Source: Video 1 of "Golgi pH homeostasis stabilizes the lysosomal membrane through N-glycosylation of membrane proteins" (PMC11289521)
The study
The authors use mouse embryonic fibroblasts (MEFs) lacking GPHR, a Golgi pH regulator, to study Golgi luminal pH, glycosylation enzymes, N-glycosylation and lysosomal membranes.

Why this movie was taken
It is one of four fluorescence recovery after photobleaching (FRAP) movies, covering two enzymes in two cell lines. This one shows a living Gphr−/− MEF in which GPHR-3xFlag has been put back; this line is used as the control. The cell stably expresses B4galt1-GFP, a Golgi glycosyltransferase (β-1,4-galactosyltransferase 1) fused to GFP, shown in white on black. A single laser pulse bleached an elliptical part of the Golgi apparatus. Single panel, confocal microscope, 100× objective, 37°C. Images were taken every 15 s for 7 min; the last frame is printed 420 sec. The first frame has no printed time and may be from before the bleach, but this is not stated. No scale bar is visible in the first and last frames.

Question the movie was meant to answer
What happens to the B4galt1-GFP signal in the bleached part of the Golgi over time after the laser pulse?

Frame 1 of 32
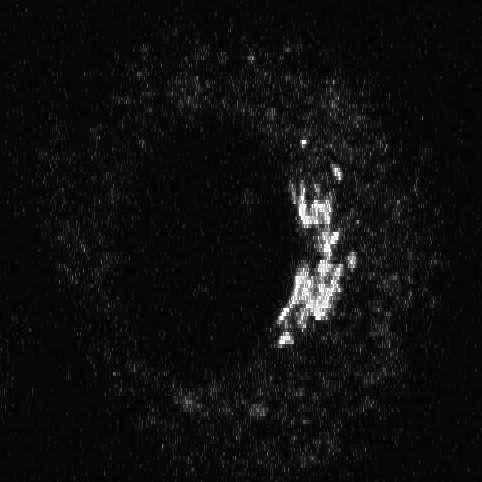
This fibroblast holds B4galt1-GFP in its Golgi ribbon, a set of cisternal stacks curving along one side of the nucleus, which shows as the large dark area free of enzyme. B4galt1 is a membrane-anchored enzyme of the trans side, where it adds galactose to N-glycans as cargo passes. It is known from other work to stay in the Golgi through retention and retrieval while still diffusing within the membrane. GPHR, restored here, supports the acidic lumen, and pH could affect how enzymes associate and therefore how freely they move.

The bleach will destroy GFP in one part of the ribbon without removing the enzyme. Any returning signal must come mainly from unbleached molecules, by diffusion through continuous cisternae and tubules or, probably more slowly, by vesicles and newly made protein.

At this point the enzyme is concentrated in two large masses joined by a narrower, patchy bridge, with a few separate elements nearby that may connect outside the focal plane. The faint haze around the nucleus could be enzyme in the ER, although noise contributes. No region is clearly bleached, and 7 min at 15 s intervals needs only 29 of the 32 frames, so this is probably the pre-bleach state, though the gaps alone cannot settle that.

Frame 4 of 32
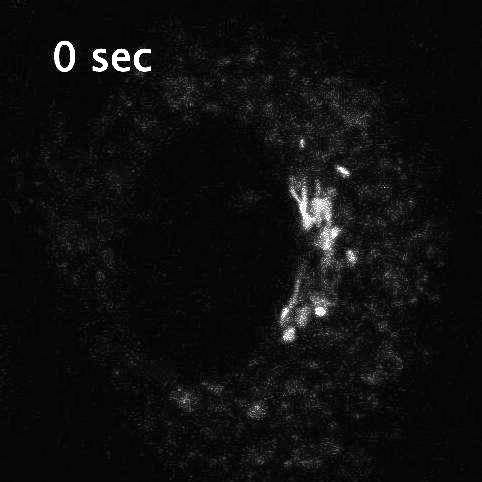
The laser has destroyed most of the GFP on B4galt1 in the part of the larger Golgi mass next to the bridge, where an outline marked the target on the still intact ribbon just before. That outline and the printed 0 sec place the first frame before the bleach. About a quarter of the earlier signal remains in the target. The enzyme there should still be in its membranes, unseen, so the dark gap is a loss of fluorescence and not of Golgi.

Visible enzyme now lies on both sides of the gap: a large pool in the other mass and the bridge, and a smaller one in the tip elements beyond it. The gap is not empty, since a thin strand along the nuclear edge and a faint haze remain. These could be incompletely bleached molecules, or molecules that had already diffused in.

Membrane just outside the target, around a persisting bright spot, has also dimmed, either from light spread or because mobile enzyme passed through the beam. The Golgi as a whole has lost roughly 30% of its displayed signal, so even complete mixing would probably leave this region dimmer than before.

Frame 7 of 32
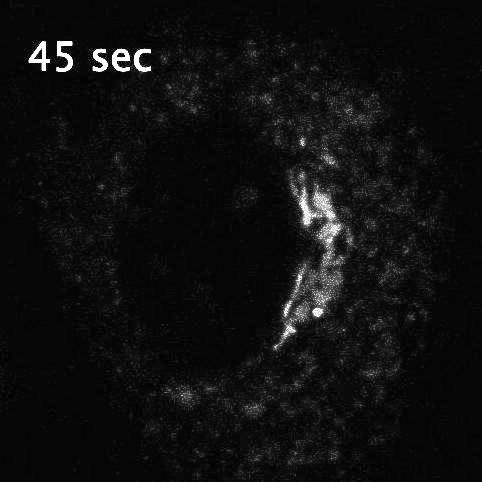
Unbleached B4galt1-GFP is moving back into the bleached part of the ribbon. Within 15 s a faint signal spans the gap, and by 45 s it forms a continuous, broad sheet from the bridge to the tip elements, at nearly half the pre-bleach signal and still dimmer than the unbleached mass. On the nuclear-edge strand, the darker half toward the bridge brightens most, while the initially bright end by the tip does not gain. This is as expected if enzyme spreads along the strand from the tip side, so the gap may be filling from both ends.

Filling this quickly and diffusely fits lateral diffusion through connected cisternae; in other MEFs, fast recovery of a tagged Golgi membrane protein is taken as a sign of an intact ribbon (PMC4058077). New synthesis would be too slow to explain it; vesicle traffic or membrane shifting in focus could contribute. The bleached Golgi therefore probably remained joined to its neighbours.

Not all enzyme is visibly mixing equally: the round bright spot stays intense beside dim membrane, as expected of a separate or poorly connected compartment. Golgi membranes are remodelling too. A side element stretches into a curved tubule reaching the ribbon and then fades, perhaps by sharing its enzyme or leaving focus, while the tip draws out along the nucleus.

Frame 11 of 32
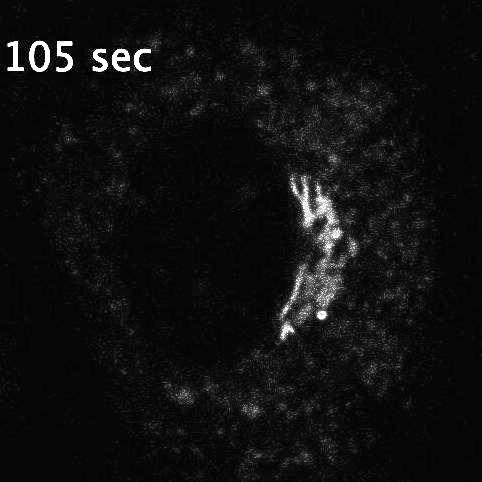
B4galt1-GFP keeps entering the bleached Golgi, but the gain is now smaller than in the first 45 s: from nearly half of the pre-bleach signal to a little over half by 105 s. The refilled sheet becomes somewhat brighter and more even, and runs without a gap from the bridge to the tip, yet stays dimmer than the unbleached mass. A fast start followed by slower filling fits diffusion: enzyme close to the edge arrives first, while enzyme from the far mass must cross the narrow, patchy bridge. An immobile fraction could also hold recovery back. The donor mass does not clearly dim as would be expected if it were feeding the sheet, but its brightest parts are at the display's maximum, which would hide a modest loss.

The round spot remains intense beside the sheet and shifts only slightly. It is also at the display's maximum, so it clearly has not mixed fully with the dim membrane, but slower exchange cannot be excluded.

The ribbon continues to remodel: its drawn-out tip shortens into a compact element by 75 s, so that extension was transient, a bright knob sharpens on the outer side of the bridge, and the unbleached mass resolves into finger-like cisternae or tubules.

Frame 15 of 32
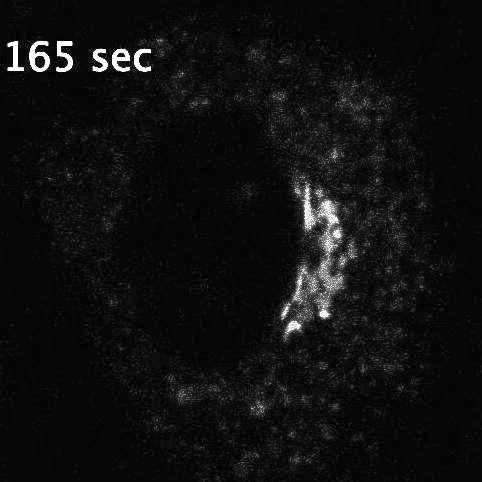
B4galt1-GFP is still refilling the bleached Golgi, but slowly: signal there rises only from about 56% to 60% of its pre-bleach level over this minute. The sheet's contrast with the bridge and the unbleached strand narrows a little, while its link to the bridge stays continuous. This fits enzyme slowly equilibrating through connected membranes after the fast early phase.

The refilled sheet also changes form, from a fairly uniform area to strands around darker gaps, so cisternae are probably shifting or becoming fenestrated. The finger-like extensions of the unbleached mass fade and shorten, leaving one dominant strand. Loss of enzyme to the bleached side could contribute, but retraction or movement out of focus would look similar. General bleaching by imaging is a weak explanation, since the Golgi's total signal does not fall over this minute.

The round spot keeps its size and stays bright, stretching slightly where it abuts a strand of the sheet. Contact could allow exchange, though the frames do not show that the membranes have joined.

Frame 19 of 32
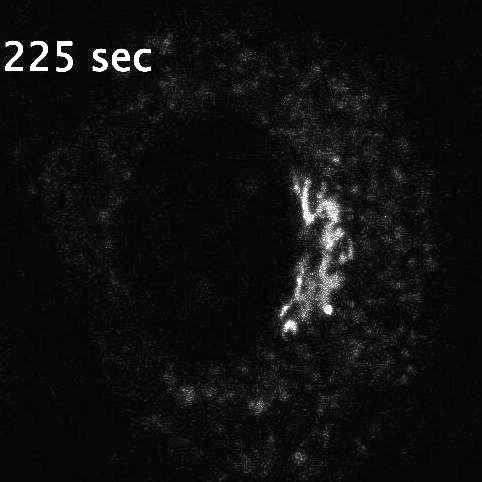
Recovery has nearly levelled off while the Golgi membranes keep moving. The refilled sheet spans the bleached region but stays at about 60% of its pre-bleach B4galt1-GFP signal over this minute, dimmer than the brightest unbleached strand. With much of the fluorescent pool destroyed, mobile enzyme may be close to evenly mixed. Slow supply through the bridge or an immobile fraction could also flatten the curve. Imaging bleaching probably matters little, because the Golgi's total signal holds steady.

The round spot stays intense despite remaining against the sheet's strand for most of this interval, so that contact probably allows little exchange. The compact tip also stays brighter than the sheet. Densely packed or edge-on membrane could make either look bright even if enzyme were well mixed, so brightness alone does not prove isolation.

Beside the bridge, patchy elements line up into a thin tubule and then curve into an open loop, while the small bright knob blends into the bridge. The ribbon thus remodels locally while keeping its overall layout.

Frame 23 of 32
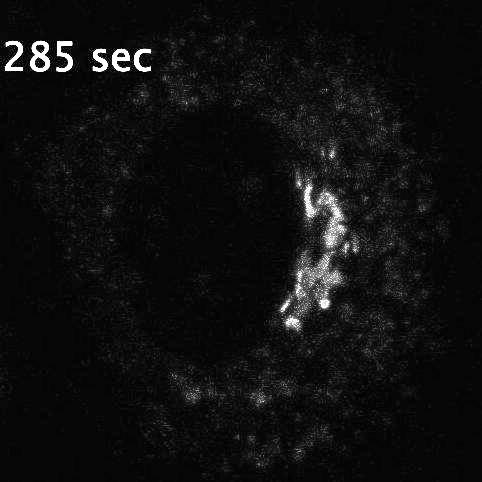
B4galt1-GFP in the bleached Golgi is close to its plateau, and what changes now is mainly membrane arrangement. The strands and darker gaps of the refilled sheet give way to a more even, compact patch by 270 s. Its signal steps up slightly at the same time, from about 59% to 63% of the pre-bleach level, and holds at 285 s. Cisternae probably shifted together or turned flatter to the focal plane, as the whole cell also shifts slightly here; a little further enzyme entry could add to this.

The sheet still joins the bridge through a narrow neck and remains dimmer than the unbleached strand, the round spot and the tip. That persistent difference is compatible with a slow or poorly exchanging fraction, but also with denser membrane in the bright elements.

The open loop beside the bridge does not last: by 255 s it appears as two short elements, which persist. The tubule may have severed, or its connecting part may have left focus. In the unbleached mass, membrane resolves into a smoother arch beside the dominant strand, so local remodelling continues within a stable ribbon.

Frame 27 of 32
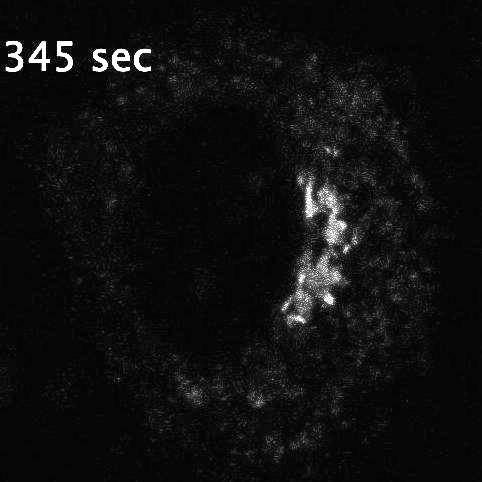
B4galt1-GFP stays near its plateau: the refilled sheet shows no clear further gain, while the Golgi membranes keep rearranging. The sheet is now only modestly dimmer than the bridge, as expected if mobile enzyme is close to evenly mixed. Its neck to the bridge thins and becomes hard to follow by 315 s, so this link may be intermittent or may dip out of focus. With the pools nearly equal, losing it would change brightness little.

The bright elements change shape as well. The tip flattens from a compact cap into a short curved bar, and the round spot elongates against the sheet by 345 s while staying intense. These changes fit membrane turning or deforming, so geometry may explain part of their brightness, though the spot could still exchange enzyme poorly. In the unbleached mass, the smooth arch condenses into a shorter patch beside the persistent strand.

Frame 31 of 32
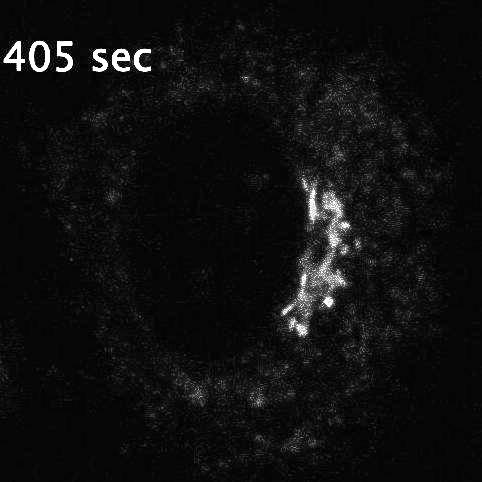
B4galt1-GFP stays at its plateau in the bleached Golgi, with no clear further gain in the sheet, but the sheet's link to the bridge is visible again. From 360 s the neck forms a distinct, tubule-like band that strengthens to 405 s, so its earlier thinning was probably a dip out of focus or a brief narrowing. Because this path stays open without brightening the sheet, little net enzyme appears to be flowing, as expected when mobile pools are nearly balanced. An immobile fraction could still contribute.

The round spot stays at the sheet's edge, lengthens again at 375 s and is more compact by 405 s. It remains intense throughout, still compatible with poor exchange or with dense membrane. The tip goes from a bar to an arch to a hook, then partly splits into two lobes.

In the unbleached mass, the strand's foot curves toward the neighbouring patch from 360 to 390 s, then straightens at 405 s. A knob sharpens on the bridge's outer side, and the short elements beside it become rounder and fainter; the frames do not show whether any of these are budding carriers.

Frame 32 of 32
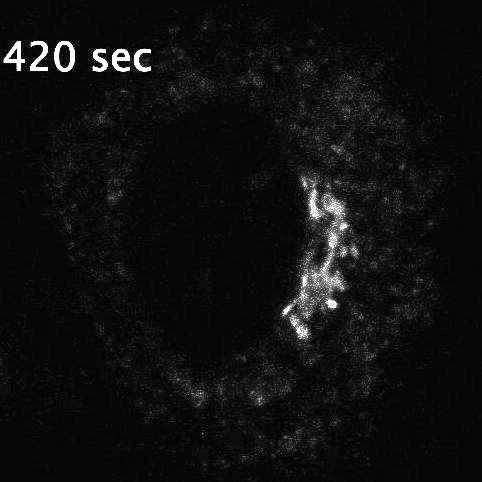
B4galt1-GFP ends the movie still at its plateau: the bleached Golgi gains no clear signal in this last interval, although its neck to the bridge stays visible. Over the 7 min, well over half of the eventual recovery came in the first minute and the rest slowly, as expected for a largely mobile enzyme diffusing through connected cisternae. The region ends near three-fifths of its pre-bleach signal, while the whole Golgi keeps about three-quarters of its own, so much of the shortfall reflects the destroyed pool. An exact mobile fraction needs unclipped intensities. In the matching knockout cell the bleached gap stays far darker, which would fit GPHR supporting enzyme mobility or ribbon continuity, but that is one cell of each kind.

Small rearrangements continue. The tip's two lobes now form one short rod, so they probably never separated. The unbleached strand's foot hooks toward its neighbouring patch again, suggesting repeated flexing or a shift in focus, with no proof of fusion. The bright spot lengthens slightly but remains intense beside the sheet, still compatible with a poorly exchanging compartment or densely packed membrane.

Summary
B4galt1 is a membrane-anchored Golgi enzyme that galactosylates N-glycans. Retention and retrieval keep it in the Golgi, yet work in other cells shows it can still diffuse within the membranes. In this rescued fibroblast, B4galt1-GFP fills a ribbon along the nucleus: two masses joined by a patchy bridge. By 0 s the laser has destroyed GFP in much of the larger mass, leaving dimmed membrane, a thin strand, a bright spot and tip elements.

Unbleached enzyme returns within 15 s, and by 45 s a dim, continuous sheet spans the gap. Gain then slows to about 165 s; after that the signal stays near a plateau to 420 s, apart from a slight step around 270 s when the sheet compacts. This time course fits lateral diffusion through connected cisternae, the usual reading of fast Golgi recovery in MEFs (PMC4058077), with vesicle traffic possibly contributing. Meanwhile membranes keep remodelling: tubules and a loop form and disappear, the tip changes shape, and the sheet's neck to the bridge fades and strengthens again, while the ribbon's overall layout persists.

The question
B4galt1-GFP signal returns to the bleached Golgi quickly but incompletely. As a share of its pre-bleach level it is about 24% at 0 s (frame 4), 47% at 45 s (frame 7), 56% at 105 s (frame 11), 60% at 165 s (frame 15) and 60–65% from 270 to 420 s (frames 22–32). It ends dimmer than before the bleach, but close to the bridge.

The movie answers the direction and timing clearly, but the extent only partly. The bleach removed roughly 30% of the Golgi's displayed signal, which explains much of the shortfall; an immobile fraction and focus shifts could explain the rest. Imaging bleaching looks minor, because the Golgi's total signal does not fall afterwards. The brightest membranes are clipped in the display, so these values are approximate. In the paper's matching knockout movie the bleached gap reaches only about a quarter of its earlier signal by 105 s and stays far darker to the end. That contrast fits GPHR supporting B4galt1 mobility or ribbon continuity, but one cell of each kind cannot establish it or separate the two.

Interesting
1. The round spot at the sheet's edge stays intense from 0 to 420 s, even while touching the sheet. It may be a compartment that exchanges little enzyme, or densely packed membrane; it is at the display's maximum, so a modest loss would not show. I am moderately sure of its persistence, but unsure of its identity. Bleaching the spot alone, and co-imaging TGN or endolysosomal markers, would help separate these.

2. The neck between sheet and bridge dims at 315–345 s without vanishing, then forms a tubule-like band from 360 s. Ribbon links may narrow and widen, gating enzyme supply, but a dip out of focus is as likely. Fast 3D imaging with repeated bleaching of one side would test this.

3. Elements beside the bridge form a tubule, then an open loop around 225 s, and two short pieces by 255 s. This could be severing and local Golgi remodelling. I am fairly sure of the shape changes, but not of scission. Super-resolution volumes with a second Golgi membrane marker, with and without microtubule disruption, would show whether membrane breaks and what drives it.

